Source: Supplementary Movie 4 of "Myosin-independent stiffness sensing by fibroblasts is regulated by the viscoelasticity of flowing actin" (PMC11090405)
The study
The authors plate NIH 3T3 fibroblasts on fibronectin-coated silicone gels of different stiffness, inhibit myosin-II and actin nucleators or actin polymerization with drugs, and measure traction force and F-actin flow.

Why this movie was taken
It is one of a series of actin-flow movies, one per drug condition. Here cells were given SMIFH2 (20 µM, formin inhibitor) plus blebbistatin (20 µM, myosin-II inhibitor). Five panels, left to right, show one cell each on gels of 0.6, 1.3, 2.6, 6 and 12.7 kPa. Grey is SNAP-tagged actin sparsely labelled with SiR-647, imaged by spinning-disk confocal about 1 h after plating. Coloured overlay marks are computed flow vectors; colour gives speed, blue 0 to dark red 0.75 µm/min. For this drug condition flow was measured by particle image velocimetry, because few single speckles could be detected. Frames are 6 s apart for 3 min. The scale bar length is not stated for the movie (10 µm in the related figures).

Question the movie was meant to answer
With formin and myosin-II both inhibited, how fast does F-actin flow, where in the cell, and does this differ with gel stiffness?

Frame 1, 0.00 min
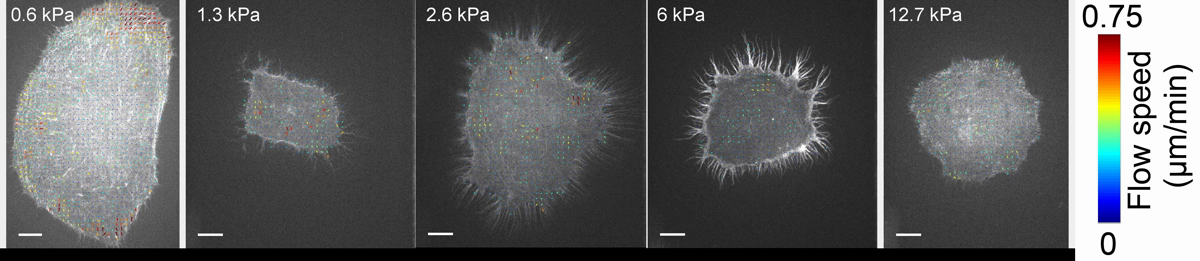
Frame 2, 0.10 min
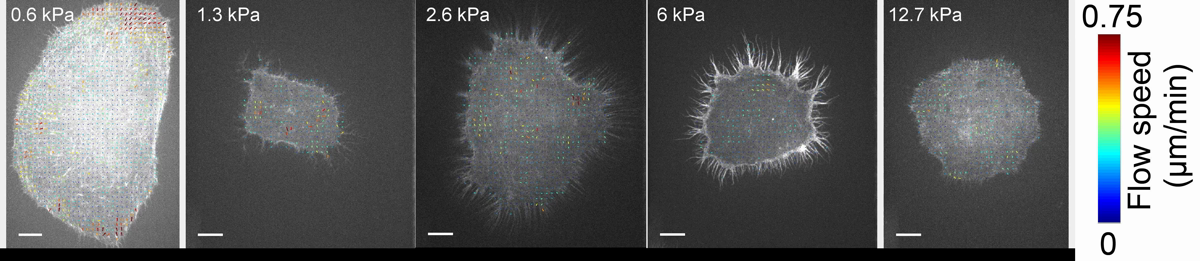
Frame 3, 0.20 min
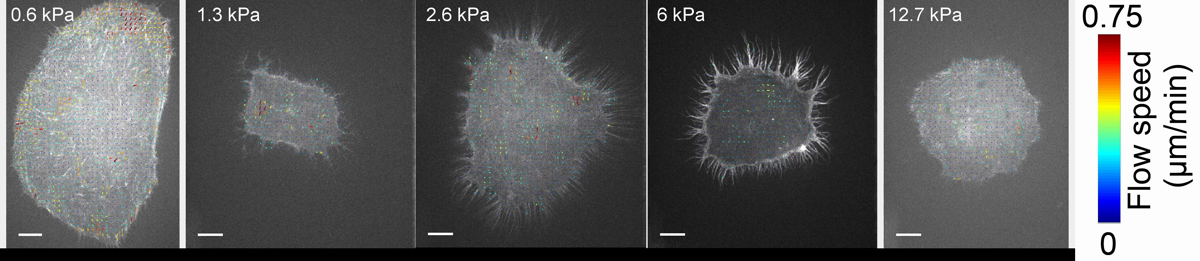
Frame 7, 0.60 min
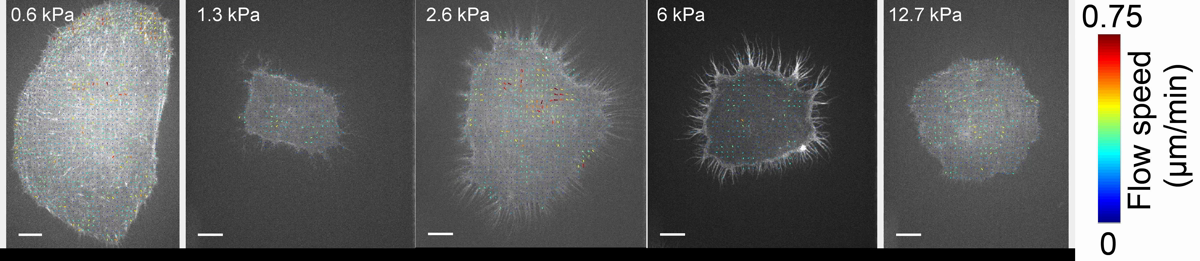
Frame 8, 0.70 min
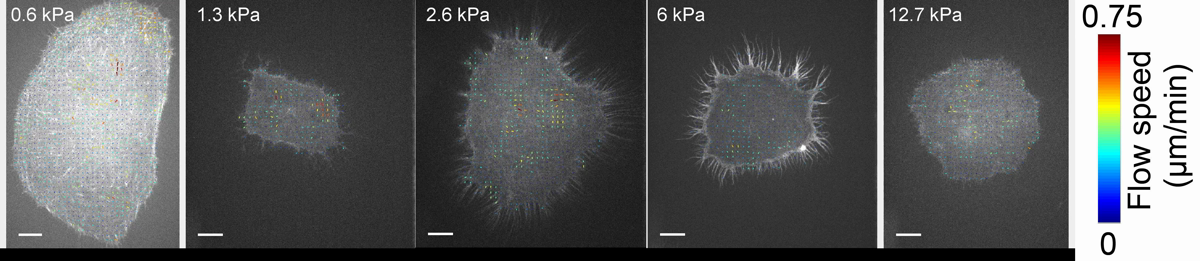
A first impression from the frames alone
Inward actin flow at the soft-gel margin fades within about half a minute of the start of recording. With formins and myosin-II inhibited, flow should come mainly from edge assembly, which ought to be roughly steady in a cell already treated. Instead the peripheral meshwork creeps inward clearly at first, and most of that flow fades by about 0.6 min, although the lower tip continues more slowly. The fast vectors at the margin thin out over the same interval. The drop may reflect an edge-assembly burst ending, clutch engagement slowing the flow, or a response to imaging light or focus settling. Steady-state flow is usually assumed when such maps are averaged, so a transient would bias the soft-gel value. Only one cell is shown.

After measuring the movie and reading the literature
Edge actin flow slows in one short recording
In one drug-treated fibroblast on very soft gel, actin along parts of the cell edge really does slide inward more slowly as the three-minute recording goes on, but one cell cannot show why, and the same paper already plots slow rises and falls of flow on soft gel.

What cannot be tested comes first. This is one cell; the four other cells given the same drugs show no inward rim flow that could fade. There are no gel beads, no light-dose series and no adhesion signal in the movie, so the cause stays open.

What is seen is real. The authors' own fast vectors disappear from the top rim between frames 1 and 10, while those in the core do not. Ignoring the vectors and registering the grey meshwork, I find inward speed falling from 0.41 to 0.09 um/min at the upper right, from 0.22 to about 0.05-0.1 at the left, and from 0.31 to 0.10 at the tip. A second estimator agrees, and it recovers an injected slowing after fading, overlay masking and static pattern are added. Five of seven rim regions slow; the upper left margin is slow throughout and the right edge has no early maximum. The left side drops within half a minute, the upper end and tip over about a minute.

Bleaching is the obvious suspect, since signal falls by almost half. Dimming early frames to the later contrast barely changes the measured speed at most places, although a stronger static pattern than I measured would lower it. Drift fails because the ends approach each other. A constant edge retraction of about 0.14 um/min underlies the whole recording, so what fades is the flow beyond it. One measure disagrees: a peak follower over the wide top area shows a steady creep. Confined to the upper right it is faster early, but with large errors. Early flow there is thus local.

In other drug conditions a fall of 20% or more occurs in 4 of 20 panels, mostly with partial recovery, and the fastest cell stays steady. That neither proves nor excludes an effect of light.

The paper's figures for this drug pair plot averages only. For blebbistatin alone it shows flow on 0.6 kPa starting high, falling over about 100 s and recovering, and builds such swings into its model. Earlier work saw flow slow locally where adhesions form. A slow swing is therefore the most economical account, about 40%, ahead of light (25%) and settling or recoil (20%); no recovery was seen, so it is inference.

A three-minute mean for this cell mixes a faster start with a slower remainder. Whether that affects the published mean of 8 cells is untested.

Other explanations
(a) Response to imaging light, about 25%. For: starts with the recording; small early falls in about 15 of 20 other panels. Against: only 4 of 20 reach 20%, most recover, the fastest is steady. No dose series exists.
(b) Focus, gel or cell settling, or elastic recoil after the stage move, about 20%. For: edge retracts on four sides; inward motion is graded over about 20 um; no beads. Against: edge retraction is near constant while meshwork slows; the right edge does not share the early maximum; autofocus used.
(c) New adhesions engaging and slowing flow, about 10%. Known within seconds but local. No adhesion channel in this movie.
(d) Bleaching biasing the tracking, about 5%. Signal falls to 0.56. Early frames dimmed to later texture with the measured static pattern gave 0.37 / 0.19 / 0.20-0.23, while observed fell to 0.09 / 0.08 / 0.10. Counter-result: with a static pattern stronger than that measured late (2.5-4 against 1.7) early speeds drop to 0.28-0.19 at the upper right and 0.11-0.05 at the tip, so the size of the late values, chiefly at the tip, is less certain.
(e) Stage drift: rejected, top and tip move towards each other.

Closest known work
Nearest: PMC11090405 (source, opened). Same lab, gel, label and myosin inhibitor; flow on 0.6 kPa swings slowly (Fig. 7). Left as new: a fall under added SMIFH2, in several rim regions of one cell. 
PMC2535565 (opened at keyword passages): nascent adhesions slow lamellipodial flow within seconds. Differs: local, adhesions imaged, no drug pair or gel. 
PMC8553091 (opened at keyword passages): in a model, stopping filament addition cuts flow to about half in 30-35 s; differs: simulation of cytochalasin. 
PMC8121067 (not opened; opening): SMIFH2 also inhibits myosin. 
PMC3914813 (not opened; opening): lamellipodia form and retract repeatedly.

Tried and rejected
Against my reading, first: wide-area peak follower showed no early burst though its positive control did; upper left margin and right edge do not slow from an early maximum; no recovery by 3 min; steady flow in the fastest other panel; a strong assumed static pattern lowers tracked speed; background pattern correlates 0.5-0.6 between frames.
Rejected: drift, bleaching as main cause, overlay leakage (dilated mask). Positive controls: an added 0.9 px shift was recovered as 0.89-0.95 px, and an injected slowing passed through the real overlay mask, fading and static pattern was recovered by masked correlation as 0.38, 0.28, 0.19, 0.15, 0.07. 
A check failed. Frame 22 is abnormally dark, display is rescaled per frame; most averages were made without it. Frames 1 and 2 seem to share vectors. Searches for light-induced slowing of flow gave only general phototoxicity papers.

